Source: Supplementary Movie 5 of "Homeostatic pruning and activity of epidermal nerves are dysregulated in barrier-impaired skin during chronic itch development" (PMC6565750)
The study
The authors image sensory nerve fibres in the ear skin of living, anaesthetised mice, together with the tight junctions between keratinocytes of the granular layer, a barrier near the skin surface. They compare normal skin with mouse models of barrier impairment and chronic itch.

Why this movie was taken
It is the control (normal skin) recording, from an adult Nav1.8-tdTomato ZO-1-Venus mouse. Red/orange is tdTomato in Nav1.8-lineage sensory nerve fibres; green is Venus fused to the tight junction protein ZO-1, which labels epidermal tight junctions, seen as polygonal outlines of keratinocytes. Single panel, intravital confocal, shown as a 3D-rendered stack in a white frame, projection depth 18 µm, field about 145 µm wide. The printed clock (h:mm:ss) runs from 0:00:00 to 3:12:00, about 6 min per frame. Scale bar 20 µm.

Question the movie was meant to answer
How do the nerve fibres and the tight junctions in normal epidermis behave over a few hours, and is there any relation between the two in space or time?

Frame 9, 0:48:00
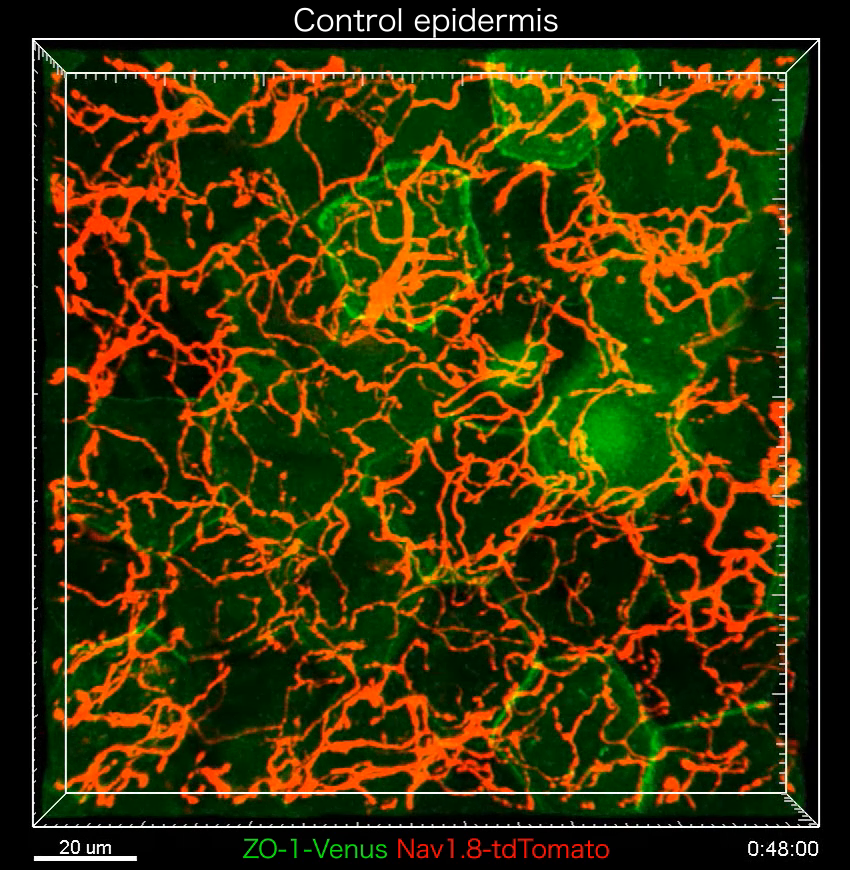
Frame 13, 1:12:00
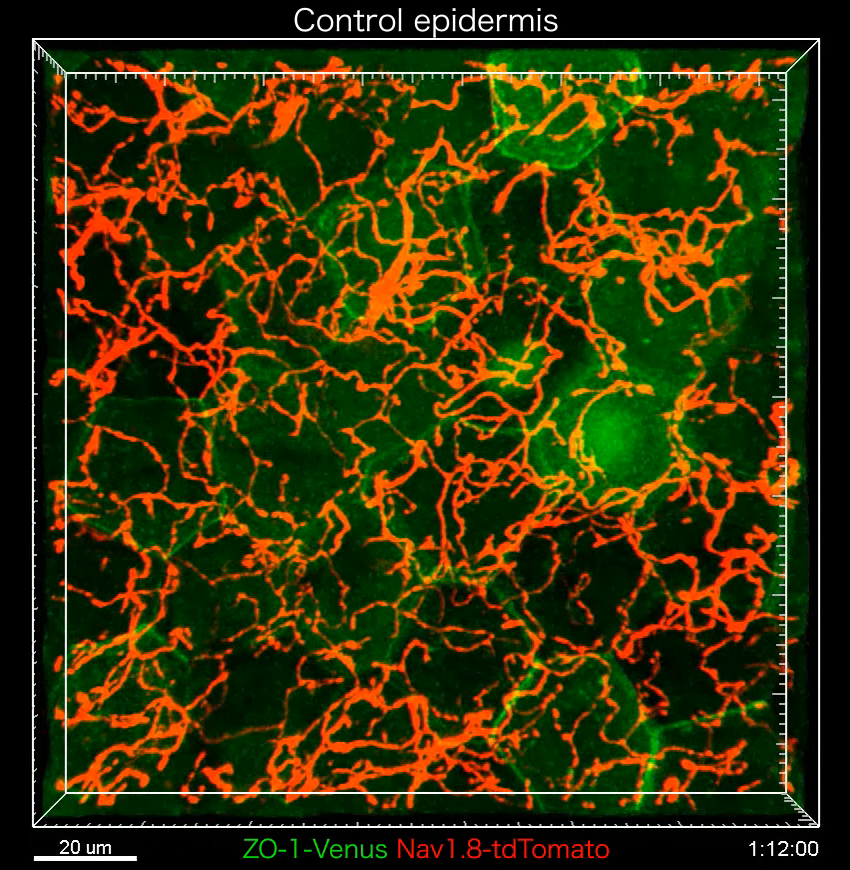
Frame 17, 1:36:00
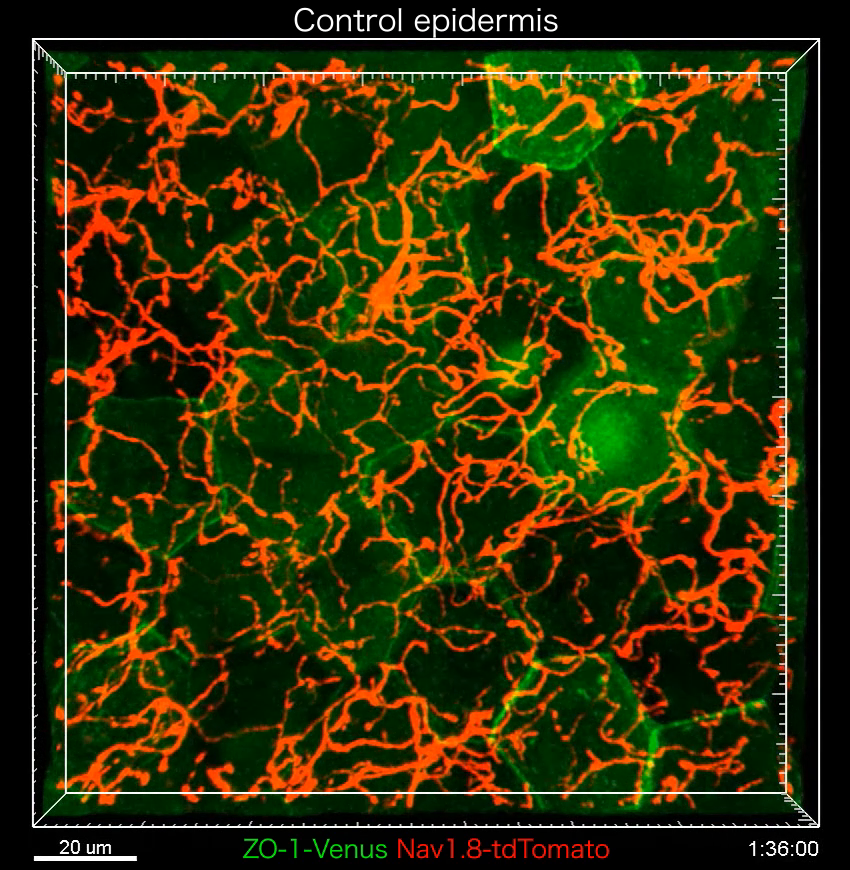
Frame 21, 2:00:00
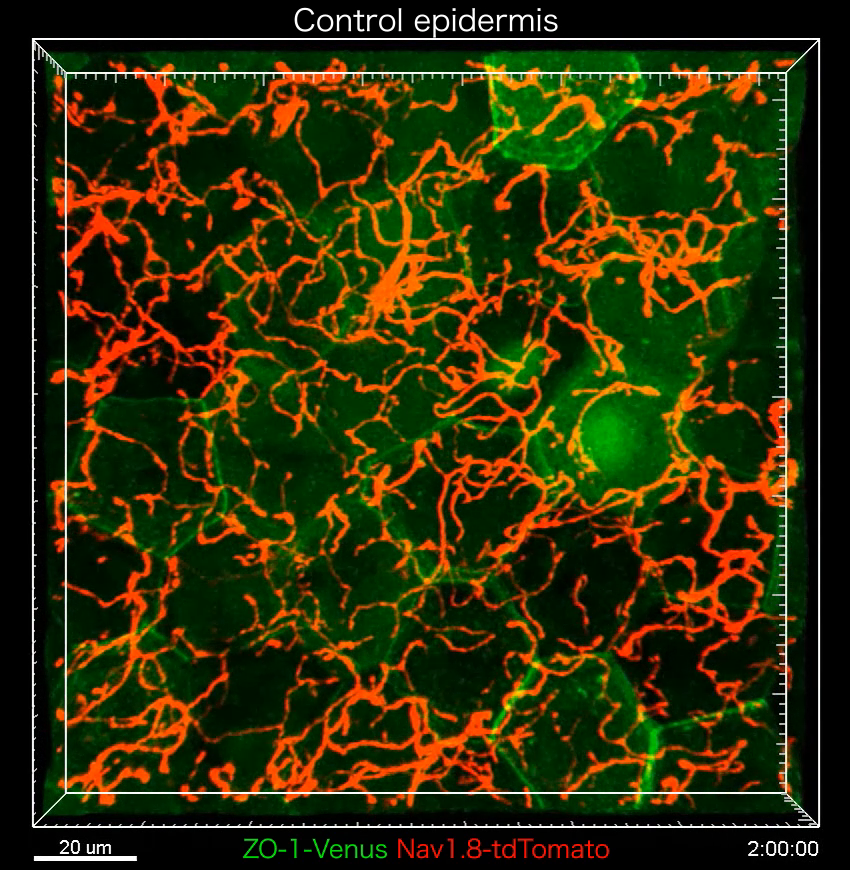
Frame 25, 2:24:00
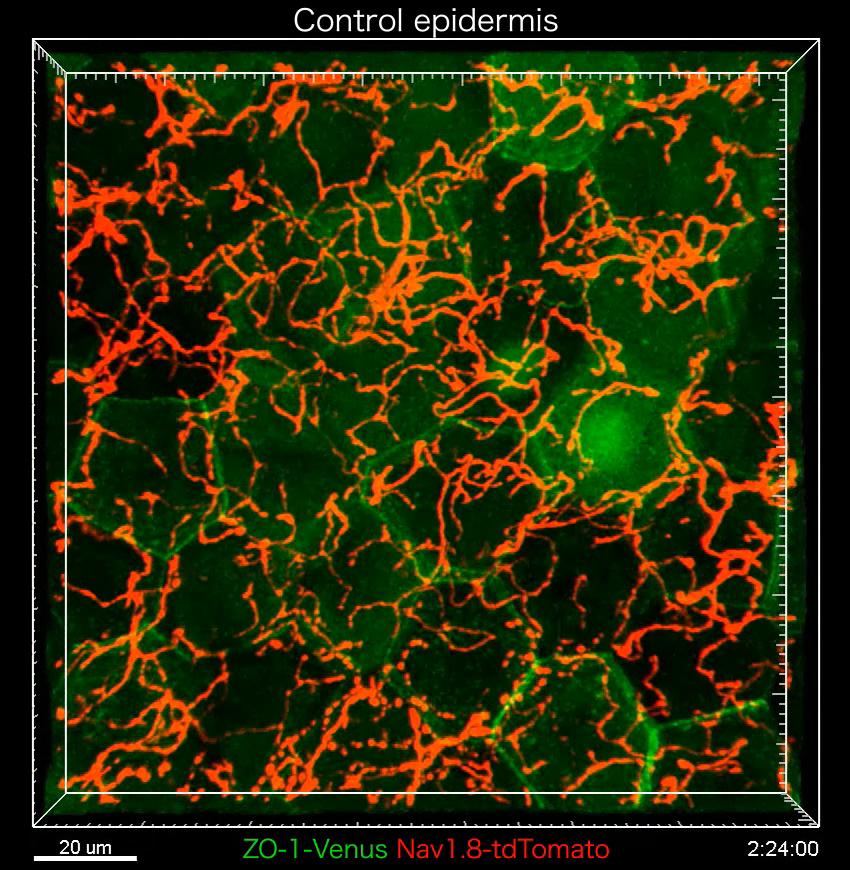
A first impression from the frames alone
A seal strengthens before the fibres along it fragment, and the shared border is near its brightest just before beading. The intervening cell's lower border becomes traceable during the second hour. Its border with the three-way-junction cell brightens clearly between about 1:42 and 2:18, and the fibres along both borders bead at 2:24. The order is seal first and nerve second, opposite to a model in which barrier breakdown harms endings. Inference: a maturing junction could trap, pinch or isolate endings that cross its plane. Overlying bright fibres may leak into the border signal, so the late peak needs the Venus channel alone.

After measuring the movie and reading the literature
New skin seals form, then nerve fibres break
In one recording of normal mouse skin, new cell-to-cell seals appear around one cell and about 40 to 90 minutes later nearby nerve fibres break into beads, which is the source paper's own main result, shown there for this same cell.

What cannot be settled comes first: there is one control recording, no raw depth stack and no perturbation, so cause and mechanism are untested. A within-field test of whether strengthening borders are the ones where fibres bead did not support a simple rule: 4 of 9 strengthened borders beaded.

The reported order is nevertheless real at 3 of 3 named borders of one keratinocyte. Movie 6 shows the same corner with Venus alone. The lower border's inner line steps up at 0:54, the low end of the shared border at 1:24, and a second lower-left line appears at 1:36-1:42. Fibres bead at 2:18-2:24. The seal leads by about 36 to 90 minutes. Drift, splicing and fibre bleed-through do not explain this.

The details need trimming. The lower border is a replacement: its outer line fades while an inner line, present from the start, gains. The lower-left gain is clear only in Movie 6. The shared border was already bright and rose about 18%; two measures disagree on whether it fell afterwards. The non-strengthening upper-left border also gained beads. Fibre density matters: beads appeared at 5 of 6 fibre-rich borders and 1 of 5 sparse ones, but one strengthening, fibre-rich border gained none.

The best account is pruning at newly forming junctions for the lower-left and lower borders, at about 75%. Its strongest support is the paper's side view of one lower-left crossing, where new ZO-1 meets the fibre at 90 min and the fibre is gone there at 144 min, plus the paper's counts in 4 control and 3 Spade mice. In Spade Movie 8 one fibre on one sharpened junction lasts about two hours. For the shared border, the authors' label is different: 'Pruning 3', a non-junction site with a brief ZO-1 spot. Pinching or trapping is inference.

None of this is new. The source's abstract, Fig. 4a-c and Movie 6 present this event in this recording, and its Discussion proposes constriction. The paired lines match the edge-by-edge junction replacement in PMC5127639. What remains is minor: all three prunings begin within one or two frames although ZO-1 rose at different times, which could mean a shared local trigger. The groups are neighbours and may share a parent branch, so this is one event, and it scores low.

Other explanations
(1) Shared-border fibres were cut at a non-junction point and the border's brightening is ordinary turnover; about 60% for that border. For: 'Pruning 3' in Fig. 4a, brief ZO-1 spot at 144-150 min in Supp. Fig. 4c, Movie 10. Against: its ZO-1 stepped up 54-60 min earlier.
(2) Fibre light leaking into green; under 5%. Against: Venus-only panel and low-red pixels both show the change. It does remain a caution for the full projection.
(3) One local trigger, such as a failing shared parent branch or imaging damage, with junction timing coincidental; about 20%. For: synchronous beading at 2:18-2:24 despite steps at frames 10, 15 and 17-18; beads beside the non-strengthening upper-left border; 5 of 9 strengthened borders without beads. Against: fibres outside the patch look intact.
(4) Beading first and ZO-1 second; under 5%: all three steps precede frame 24.

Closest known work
PMC6565750 (opened; the source): same recording, cell, order and proposed mechanism; it differs only in calling the shared-border fibres non-junction pruning. Left as new: per-border timings and the 4-of-9 count only. PMC5127639 (opened, passages around three search words): in ZO-1-Venus mouse ear a smaller new polygon appears beneath the old one, edge by edge, then the old one goes, which matches the lines here; no nerves in the passages returned. PMC10791129 (not opened, search opening only): human keratinocyte-nerve contacts by high-resolution imaging; no pruning in the opening.

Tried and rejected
The first fixed lines missed the upper-left border and the '3way right' junction; both were re-placed in a check, where '3way right' gains ZO-1 (60 to 70) instead of falling. Raw green carries fibre colour, so it was replaced by low-red pixels and the Venus panel. Earlier statement that the shared border does not fall after beading in the Venus panel is withdrawn: two measures disagree. The rule that strengthening predicts beading failed (4 of 9). Whole-region bead counts are noisy, so checked by eye.

